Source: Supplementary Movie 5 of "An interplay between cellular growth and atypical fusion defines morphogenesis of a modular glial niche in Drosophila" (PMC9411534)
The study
The authors ask how cortex glia (CG), which form a meshwork around neural stem cells in the Drosophila larval central nervous system, grow and build that network. They use clonal labelling, cell cycle markers and live imaging.

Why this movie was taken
It belongs to the part on how CG nuclei behave over the cell cycle and in relation to their neighbours. It films CG in a living, dissected larval brain kept in culture medium. The printed label is CG > Hist::RFP: RFP-tagged histone driven in CG, so grey signal marks CG chromatin; cell membranes and cytoplasm are not labelled. Single panel. The clock runs from 0 to 86 min over 44 frames, about 2 min apart. The methods describe confocal z-stacks of 5-10 µm at 0.5 µm steps, on the ventral side of the ventral nerve cord. No scale bar is visible in the frames seen; larval age is not given.

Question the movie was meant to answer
What does the chromatin of nearby CG nuclei do over time, and how does the timing compare between them?

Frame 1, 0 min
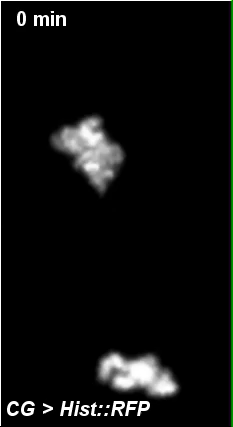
Cortex glia (CG) are large, thin-walled cells that wrap individual neural stem cells and their progeny, forming a continuous meshwork through the larval nerve cord. They grow as the lineages they enclose expand, and in other work that growth, which is nutrition-dependent, involves DNA replication. A glial nucleus could enlarge its genome by endoreplication, without condensing chromosomes, or enter mitosis, in which chromatin condenses, aligns and separates. Histone::RFP follows these chromatin changes directly, but with membranes unlabelled it cannot show whether the cytoplasm divides or whether two nuclei share a cell. The experiment asks whether neighbouring nuclei change state, and whether they do so together.

At the start, two CG chromatin masses lie well apart; the unlabelled tissue between them probably contains neural stem cells, their progeny and glial cytoplasm. Both nuclei are irregular rather than round, perhaps because they are squeezed between the cells they wrap. The upper nucleus has patchy, moderately bright chromatin, with denser clumps in a more diffuse mass. The lower one is brighter and gathered into thick lumps, suggesting more compact chromatin and possibly an approach to mitosis, although higher reporter level, DNA content or focal depth could also explain it. Neither shows a metaphase plate or separating chromosome sets, so the cell cycle phase remains open.

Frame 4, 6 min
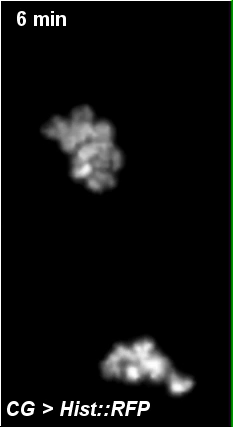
Both CG nuclei are actively rearranging their chromatin, and they probably hold condensed chromosomes in early mitosis, around late prophase or prometaphase. In the upper nucleus, the pointed lower end blunts and the outline breaks into short, finger-like lobes, like chromosome arms. In the lower nucleus, the thick lumps shift relative to one another from frame to frame, and one at the end moves outward until only a narrow neck joins it to the rest. Because it is much smaller than the main mass, it looks more like a displaced group of chromosomes than an anaphase set. Spindle microtubules pulling on chromosomes could produce such movements, though rotation or focus shifts may contribute.

The knobbly outlines now suggest condensed chromosomes more than the squeezed nuclei proposed earlier. Neither mass has aligned or divided, but their similar state is a first hint that the two may be progressing together.

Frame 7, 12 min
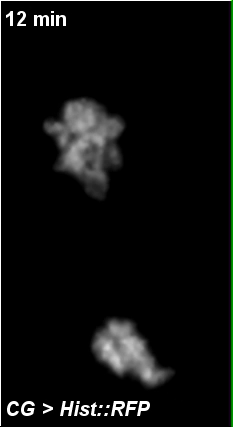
Both CG nuclei still appear to be in prometaphase, with chromosomes jostling but not yet aligned. In the lower nucleus, the displaced chromosome group is partly drawn back: its narrow neck broadens and the main mass becomes a more compact oval, leaving only a short tail by 12 min. That supports the earlier reading of a stray group over anaphase, since separating sets should move apart. Kinetochore capture by spindle microtubules probably gathers it, although turning of the mass may exaggerate the change.

The upper nucleus stays spread out. A notch opens in its side by 10 min, and by 12 min stubby lobes project around a dimmer interior, as if chromosome arms splay outward from a forming spindle. Its Histone::RFP dims mainly because the chromatin spreads: total signal falls only about 6% from 6 to 12 min while the mass covers about 15% more area. The lower nucleus instead loses about a fifth of its signal without spreading, which bleaching, depth or turning could cause; the persisting lobes argue against decondensation in either. The two remain in broadly similar states, with the lower one perhaps slightly more gathered; neither shows a clear plate.

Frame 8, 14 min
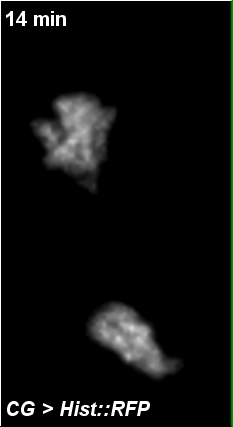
Both CG nuclei keep reshuffling their chromatin without aligning or separating it, so if this is mitosis they remain before metaphase. The lower mass lengthens, its notches fill in, and its few thick lumps give way to a finer pattern with scattered bright points; its short tail persists but fades. Chromosomes moving on a forming spindle could redistribute this way, but the mass is too broad and uneven to call a plate, and a turn toward the viewer or a focus change could also lengthen it. The smoother outline slightly weakens the case for condensed chromosomes, and the lengthening undercuts my earlier suggestion that this nucleus was the more gathered one.

In the upper nucleus, the lobes on one side merge into a straighter edge and the dim interior fills in, while a deeper cleft sets off one arm on the opposite side. Both nuclei are therefore remodelling over the same two minutes, which is compatible with shared timing, but neither passes a landmark sharp enough to test synchrony.

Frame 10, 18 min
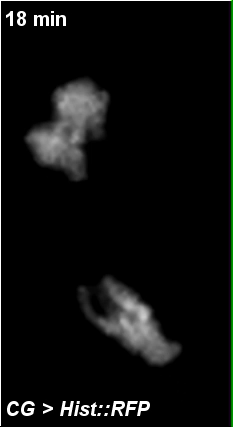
The upper CG nucleus begins to part its chromatin into two, while the lower one stretches and throws off a side strand. In the upper nucleus, the side arm thickens, then the opposite edge caves in, leaving by 18 min two lobes of roughly similar size joined by a waist about two-thirds as wide as they are. The mass also lengthens by about a fifth. The start of anaphase is the simplest reading, although no clear plate came first and the lobes are still broadly joined, so rearrangement around a forming spindle is not excluded.

The lower nucleus also lengthens by about a fifth but has no waist. Its broad end first thins to a faint patch by 16 min, then resolves by 18 min into a slender curved strand beside a thicker, brighter one, joined further along, while the tail merges into the blunt opposite end. Such a discrete strand looks like condensed chromosome arms, reversing the doubt raised by the smoother outline at 14 min. It is a thin offshoot rather than a second set, so segregation is not yet visible here; chromosomes drawn out along a spindle could explain the stretching. Both nuclei lengthen over the same four minutes, which modestly strengthens the case for coordination, but the upper one seems ahead.

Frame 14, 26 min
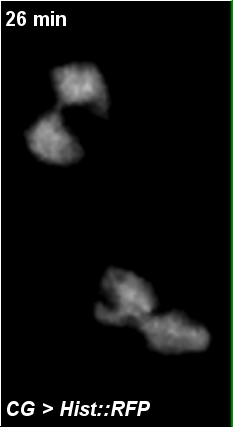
Both CG nuclei are now splitting their chromatin into two sets, most simply read as anaphase. In the upper nucleus, the waist narrows steadily from 20 min until only a thin thread joins two similar, compact lobes, which have moved apart modestly. The lower nucleus is indented on one side from about 22 min but pinches clearly across its middle only between 24 and 26 min, when a short, thicker bridge links its two sets. Its slender strand shortens and thickens toward one of them, as a trailing chromosome arm would if spindle forces were gathering it in.

This continued parting supports anaphase onset in the upper nucleus by about 18 min. It is slow: another CG filmed in this study goes from a clear plate to two well-separated sets within about 6 min. Extra DNA copies or tangled chromatids may therefore be holding these sets together. With no clear plate seen, constriction without a normal spindle remains possible.

The two nuclei divide close together in time, the upper about four to six minutes ahead, strengthening the case for coordination; a shared cytoplasm could explain it but remains untested here.

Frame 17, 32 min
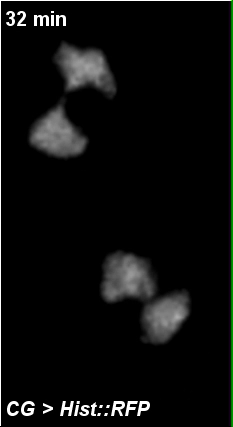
The upper CG nucleus is finishing the separation of its two chromatin sets, probably in late anaphase moving toward telophase, while the lower one still holds its sets together by a bridge. In the upper nucleus the sets move further apart and the thread thins until it looks almost broken at 32 min. The upper set's face toward its sister is hollowed with trailing corners, as expected if chromosome arms lag behind centromeres pulled poleward.

In the lower nucleus the trailing strand is absorbed into its set by 30 min. The bridge thins and loses about half its brightness but is still roughly a third as bright as the sets at 32 min, and the sets have moved no further apart, so linked chromatin is probably restraining them. The partner set changes from lying along the division axis to lying across it, as a segregating set would on a spindle, though rotation could contribute.

The ordered gathering of chromatin favours spindle-driven mitosis over simple constriction. The upper nucleus leads, so timing is close but not identical. Neither pair has clearly decondensed, and cytoplasmic division remains unseen.

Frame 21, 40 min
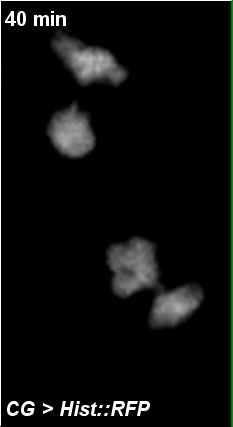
The upper CG nucleus completes its chromatin separation, while the lower one is still resolving its last link. In the upper pair, the thread parts between 34 and 36 min, leaving a stub on one set that shortens by 40 min. This fits a lagging chromatin strand drawn in after losing its connection. That set rounds up, perhaps beginning to form a compact nucleus in telophase, while its sister flattens into a bar across the division axis with dimmer, trailing ends. Their different shapes could reflect different tilts or crowding by neighbouring cells.

In the lower pair, one set becomes cleft and lobed and the other narrows into a bar lying across the axis, but they move apart little. A narrow bridge still joins them and is about as bright at 40 min as at 32 min. Tangled chromatids could be delaying release.

The upper nucleus thus leads by at least about four minutes at this step: close coordination, not strict synchrony. The chromatin remains compact, and cytoplasmic division cannot be judged.

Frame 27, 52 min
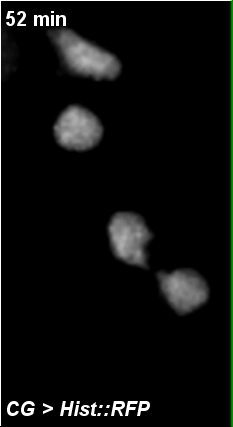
The upper CG pair is settling into daughter nuclei while the lower pair finishes pulling apart. In the upper pair, one set keeps its stub until about 46 min, then absorbs it and is smooth and round by 52 min, with evenly speckled chromatin. A nuclear envelope has probably reformed around loosening chromosomes, though no envelope marker confirms it. Its sister stays elongated, perhaps squeezed by neighbouring cells, and their spacing barely changes, so segregation movement is over.

In the lower pair, the sets now clearly move apart, mostly between 42 and 48 min, when their spacing grows by about a quarter to match the upper pair's. Their link stretches into a thread at the limit of detection: it is visible at 50 min, but at 52 min only facing points can be seen. Late spindle elongation could pull trailing, tangled chromatin this way. Both sets lose their clefts and become more compact, probably entering telophase.

So faint a thread could still connect them at 52 min, so release cannot be claimed. It has already outlasted the upper pair's by at least 14 minutes, a wider lag than I estimated at 40 min. The nuclei entered division close together, but bridge resolution differs, perhaps because each tangle must clear locally.

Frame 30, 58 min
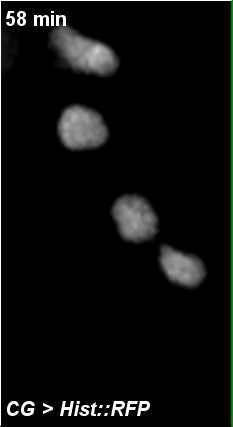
The lower CG pair is still drawing in its last chromatin while both sets rebuild into daughter nuclei. A fine thread points from one set toward its sister's tip at 54 min and joins it at 56 min, so the two were not released at 52 min, and the lag behind the upper pair is at least about 20 minutes. By 58 min the thread is barely detectable. One set has lost its hollowed face and become a rounded, speckled nucleus, which fits chromatin loosening in telophase. Its sister keeps a teardrop point facing the old link, probably trailing chromatin not yet absorbed.

The two sets no longer separate; they even come about a tenth closer, suggesting that spindle elongation has ended. Both shift steadily toward the upper pair, which hardly moves, so local tissue movement or shared glial cytoplasm probably carries them together. The upper daughters keep their spacing and broad shapes, with no sign of recondensation.

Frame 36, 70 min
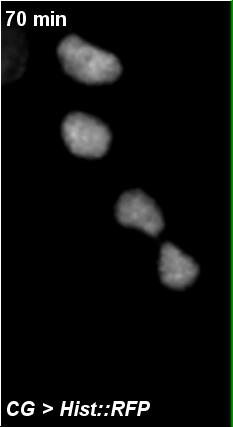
The lower CG daughters stay tied by residual chromatin for at least part of this interval, and the link may be deforming the nuclei it joins. The thread fading at 58 min did not mean release: it bridges the gap distinctly at 62 min, so this pair lags the upper one by at least 26 minutes. At 64 and 66 min only faint stubs remain on the facing sides. By 70 min the nuclei lie so close, across a gap about half as wide, that a thread can no longer be told from their blurred edges.

The rounded daughter grows a point where the thread was attached from about 66 min, and by 70 min both taper toward each other. A bridge enclosed by the reforming envelopes could pull on both nuclei, though squeezing by neighbouring cells could also shape them.

In the upper pair, the elongated daughter's dim, ragged corner fills in and its outline smooths, probably as trailing chromatin joins the nucleus, although a tilt could contribute. Its sister changes little. Fine speckling in all four fits early interphase, without clear swelling. The upper pair now also shifts toward the lower one, alongside a dim neighbouring nucleus, favouring tissue movement over a pull specific to these cells.

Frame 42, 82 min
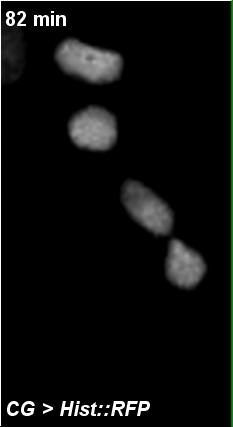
The four CG daughter nuclei are settling into interphase, and the lower pair stays stretched along its old division axis. The nearer lower daughter changes most: its broad, indented body becomes a smooth oval pointing at its sister by 82 min, while its far end dims, probably through tilt or locally looser chromatin. The sister keeps its tapered tip almost against it. Residual chromatin may still tether them, but no thread is distinct across this narrow gap, so neither release nor a longer lag can be claimed. Crowding by neighbouring cells could also shape them.

In the elongated upper daughter, a small chromatin-poor hole becomes distinct by 82 min, perhaps a nucleolus reforming, though histone label alone cannot identify it. Its rounded sister keeps its speckling and moves slightly closer, late in the interval, roughly in step with the lower pair. The elongated daughter hardly shifts, so the movement is not uniform drift, and my 70 min case for general tissue movement is weaker. Local tissue deformation or shared cytoplasm remains possible. None recondenses.

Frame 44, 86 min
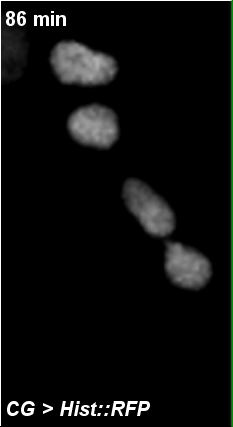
The four CG daughter nuclei stay in an early interphase-like state, and the lower pair has still not clearly let go. The farther lower daughter fills out into a rounder body, while its broad tip shrinks by 84 min to a fine point, then a faint nub at 86 min, still reaching toward its sister. This fits trailing chromatin being drawn into the nucleus while a remnant holds on, although no continuous thread is resolved and crowding could shape the tip. The nearer daughter stays elongated along the old division axis, but its facing end becomes blunter, so any pull on it may be easing.

In the elongated upper daughter, the chromatin-poor hole widens at 84 min, then blurs into patchy chromatin as the outline indents, weakening my nucleolus reading, though it may have left focus. Its sister broadens slightly.

Overall, the neighbours began segregating within minutes of each other but resolved their links at very different times. That supports coordinated entry rather than lockstep completion; shared cytoplasm and cytokinesis remain untested.

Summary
Cortex glia (CG) form the meshwork around neural stem cells, and their nuclei can increase DNA or multiply as it grows. Histone::RFP shows two neighbouring CG nuclei each dividing their chromatin in two, most simply by mitosis. From 0 to 14 min both hold irregular chromatin that repeatedly changes shape, probably condensed chromosomes before segregation, although no clear metaphase plate appears. The upper nucleus is waisted by 18 min; the lower one stretches and pinches clearly by 24-26 min, when each has two sets joined by a bridge. The upper pair's thread parts at 34-36 min, and one daughter is round by 52 min. The lower pair separates further between 42 and 48 min but keeps a thread, last distinct at 62 min; the daughters then lie too close to judge, with a small nub remaining at 86 min. Four finely speckled nuclei are left in an early interphase-like state, without recondensing. Spindle, envelope and membranes are unlabelled, so spindle action and nuclear reassembly are inferred, and cytoplasmic division is unknown. In another movie of this study, labelled for lamin, the envelope signal around a dividing CG nucleus is dispersed and a rim returns around one daughter over tens of minutes, which makes reassembly plausible here.

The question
The movie answers this partly. The chromatin of both CG nuclei remodels, splits into two sets and forms daughter nuclei. The start of segregation is close in time: the upper nucleus leads by about four to six minutes, and both have paired sets by 26 min. Completion differs: the upper link breaks at 34-36 min, whereas the lower one lasts to at least 62 min, and its release is never clearly seen. Entry into mitosis cannot be timed, because both nuclei may already be condensed at 0 min. Two nuclei also cannot exclude chance or show what coordinates them. Shared cytoplasm is plausible, since photoconverted cytoplasmic protein in other movies of this study fills CG territories with several nuclei, but it is untested for this pair.

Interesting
First, chromatin bridges persist in both divisions, lasting at least 36 minutes in the lower pair. Incompletely replicated or tangled DNA, perhaps from extra genome copies, could cause this; in other *Drosophila* tissue, most tetraploid cells dividing with reduplicated chromosomes show lagging chromosomes or bridges (PMC4898934). Imaging stress is another possibility. The bridges are clear, their cause unknown. DNA content measurements, chromosome FISH, damage markers and fixed, unimaged brains would test it.

Second, segregation is slow and follows no clear plate. Another CG in this study forms an obvious plate and parts its sets within about 6 min without a visible lasting bridge, so slowness is not a rule for CG. This pair could be undergoing a modified mitosis, such as division of a polyploid nucleus; subperineurial glia are known to use endomitosis (PMC5818001). Tilt or projection could also hide a plate. I am fairly sure of the slowness and unsure of the mechanism. Tubulin and centromere reporters, with faster volumetric imaging, would help.

Third, the two pairs draw about a third closer together, mostly between 40 and 66 min and mainly because the lower one moves, leaving four nuclei in a loose row. Shared glial cytoplasm could carry them, or tissue could deform in culture. The approach is clear, its cause speculative. Membrane labelling, photoconversion of the cytoplasm around the same dividing nuclei and tracking of neighbouring non-glial nuclei would distinguish these.

